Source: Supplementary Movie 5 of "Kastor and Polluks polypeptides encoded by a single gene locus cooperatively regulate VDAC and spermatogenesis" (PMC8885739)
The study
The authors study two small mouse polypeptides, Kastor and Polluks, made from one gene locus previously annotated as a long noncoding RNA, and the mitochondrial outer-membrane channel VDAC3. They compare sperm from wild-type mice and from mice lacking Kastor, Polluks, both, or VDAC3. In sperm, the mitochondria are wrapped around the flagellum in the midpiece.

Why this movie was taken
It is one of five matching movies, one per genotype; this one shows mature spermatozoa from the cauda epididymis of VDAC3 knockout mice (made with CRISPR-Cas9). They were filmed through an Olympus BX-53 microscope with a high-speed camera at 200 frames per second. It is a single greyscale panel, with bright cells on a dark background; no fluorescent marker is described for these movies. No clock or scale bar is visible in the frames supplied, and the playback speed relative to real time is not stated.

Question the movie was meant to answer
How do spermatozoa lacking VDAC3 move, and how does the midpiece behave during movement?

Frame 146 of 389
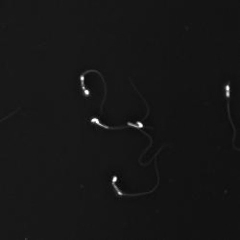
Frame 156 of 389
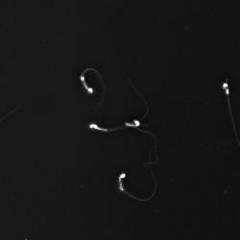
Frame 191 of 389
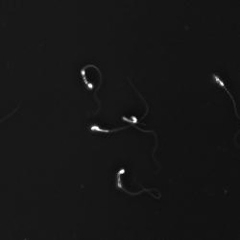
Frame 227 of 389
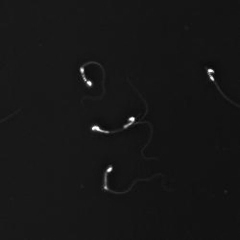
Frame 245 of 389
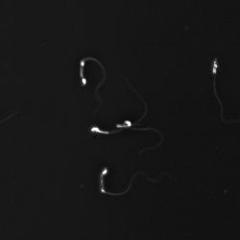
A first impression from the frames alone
One flagellum runs two programmes: a held proximal arc and a fast distal beat. Seen: the uppermost sperm keeps a one-sided arch just beyond the midpiece for most of the second half while the distal tail takes up a succession of different bends. The lowest sperm holds a shallow proximal arc with small alternating bends farther out at 200-245. Established: a simple travelling beat starts proximally and runs to the tip, so a persistent proximal bend with distal oscillation is a different regime. Inference: a stiff midpiece may remove the base-driven oscillation and let the distal axoneme oscillate on its own, or calcium may bias proximal dyneins.

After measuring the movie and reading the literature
Mutant sperm tails beat mainly past mid-tail
In some mouse sperm with stiff mid-sections (1 of 2 measured VDAC3-lacking cells, and at times in 4 of 4 double-mutant cells), the near half of the tail stays quiet or holds one bend while fast waves are strong only in the far half, a pattern that 7 normal sperm did not reach; what causes it was not tested.

Not tested: what causes the pattern. No movie changes midpiece stiffness or calcium, there is one movie per genotype, and the time base is not stated. VDAC3 knockout cells alone do not differ from wild type in my group measure.

What is seen: a sperm tail normally passes bends from near its base to its tip. In the uppermost VDAC3 knockout sperm, from frame 146 on, the first 25 pixels beyond the midpiece never change bending direction, while the far tail alternates. Waves become strong and phase-ordered from about 31-40 pixels out, at about 23 Hz if each unique frame is 5 ms. A tiny base wave below the tracing floor remains possible. The lowest sperm does this at 196-245, but its quality-passing windows later give ratios of only 1.36 and 1.91, and slow bends sweep it near 190 and 312. A third cell beats in the far tail with little arch.

Across movies I counted windows where fast bending in the far tail was at least three times that in the near tail and the near tail held its bending direction: VDAC3 2 of 6 (one of two cells), double knockout 6 of 14 (four of four cells), Polluks 2 of 14, Kastor 0 of 14, wild type 0 of 19 (seven cells). Pooled double and VDAC3 knockouts differ from wild type (p = 0.013), but that pooling and the threshold were chosen afterwards and the double knockout drives it. The ratio rises largely because the far tail bends more; near-tail bending overlaps wild type, and only one wild-type cell had large near-tail waves. A held direction alone is common in Kastor knockouts (7 of 14) and occurs in wild type (2 of 19).

The three genotypes showing the split have the stiffest midpieces in the source figure. That favours a stiff base over a junction kink, since Kastor knockouts are kinked as often. But the order is not graded, and calcium is open. The arch is not required: one double-knockout sperm beats far out without it. So "two programmes" goes beyond the data; the firmer statement is that strong waves are confined to the far tail.

The paper measures midpiece angle and swimming speed. The nearest paper opened, on Ccdc112 knockout sperm, already links a bad sheath, a stiff midpiece and disturbed tail waves; inflexible midpieces are also known in Spata33 knockouts. What is left as new is the position where waves arise, in few cells. Higher beat frequency is suggestive only.

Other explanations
1. Calcium or another signalling bias of proximal dyneins (about 22%). For: a sustained one-sided bend fits calcium-driven asymmetry (established knowledge). Against: the authors report unchanged capacitation-linked phosphorylation, and distal-only beating occurs without an arc. Untested; no calcium data.
2. Abnormal kink at the midpiece-tail junction (about 15%). For: strong curvature at s = 0-10 in the top and lowest cells; about 40% bent cells in VDAC3 and dKO (Fig. 6b). Against: Kastor KO is bent as often but gave 0/14 windows; Polluks KO is not bent but gave 3/14.
3. Cell-to-cell and sampling variation (about 10%). For: 1 of 2 gated VDAC3 cells, one movie per genotype, post hoc threshold. Against: 4 of 4 dKO cells reach the threshold, 0 of 7 WT cells do.
4. Contact with glass or a neighbour (about 5%). For: the top sperm's tip meets the pinned neighbour until about frame 170. Against: the split is strongest after contact ends and appears in separate cells.
5. Tracing or frame artefact (about 3%). Against: overlays match, duplicates removed, phase is smooth over 30-40 px.
6. Each far bend grows from a tiny base wave (the first reader's refuter): not excluded, and compatible with 1-3. In the top sperm coherence slightly exceeds the surrogate limit at s = 7 (0.65 vs 0.51) and s = 15 (0.47 vs 0.37), and the near-half signal is near the tracing floor. In Polluks cell 4 coherence is 0.78-0.90 at s = 6-18 and drops to about 0.2 at s = 24-30, so its base does oscillate at the beat frequency.

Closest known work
Nearest, PMC12218091 (opened): Ccdc112 KO mouse sperm with a malformed sheath, stiff midpiece, and curvature kymographs that are "variable and disturbed" over space and time. Same: stiff midpiece from a sheath defect alters waves along the tail. Differs: beat frequency comparable between genotypes; the passages read do not describe a held near half with waves strong only from mid-principal-piece. Its Fig. 4C was not viewed and may show it.
PMC8536318 (opened): Spata33 KO, and by citation Ppp3cc/Ppp3r2 KO, have an inflexible midpiece; links calcineurin to VDAC2. Differs: no wave-origin or frequency analysis in the passages read.
PMC8885739 (source, opened): midpiece angle only.
PMC10061002, PMC11178939 (abstracts only, not opened): calcium and calaxin control of asymmetric bends, in other animals.
PMC5680276 (abstract only, not opened): second harmonic in human sperm, superposed rather than separated along the tail.
Left as new: where along the principal piece the waves become strong and phase-ordered in these genotypes.

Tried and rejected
The first tracer gave no output and was rewritten. The central hairpin VDAC3 cell could not be traced (the tracker jumped to the pinned neighbour) and was left out. WT seed 7 lasted about 12 frames and was dropped. WT tracks misassign when cells cross (after about frame 290 in cells 2 and 4), so windows were gated on tail visibility. Peaks at 42-66 Hz in some WT windows were judged tracing noise by low amplitude or neighbouring windows, which is a judgement, not a test. A 61 Hz peak in the lowest VDAC3 sperm (320-365) was not used because coherence fell to 0.39 at s = 60. The 8 Hz high-pass removes part of the slow WT beats and may lower WT values in both halves. Rejected: that the arc is needed for the distal beat. Withdrawn from my first draft: that WT sperm in general show large base-to-tip waves (strong in only 1 of 7), that the frequency doubles or triples in general, and "3 of 4" dKO cells (3 of 4 by cell median, 4 of 4 by any window).

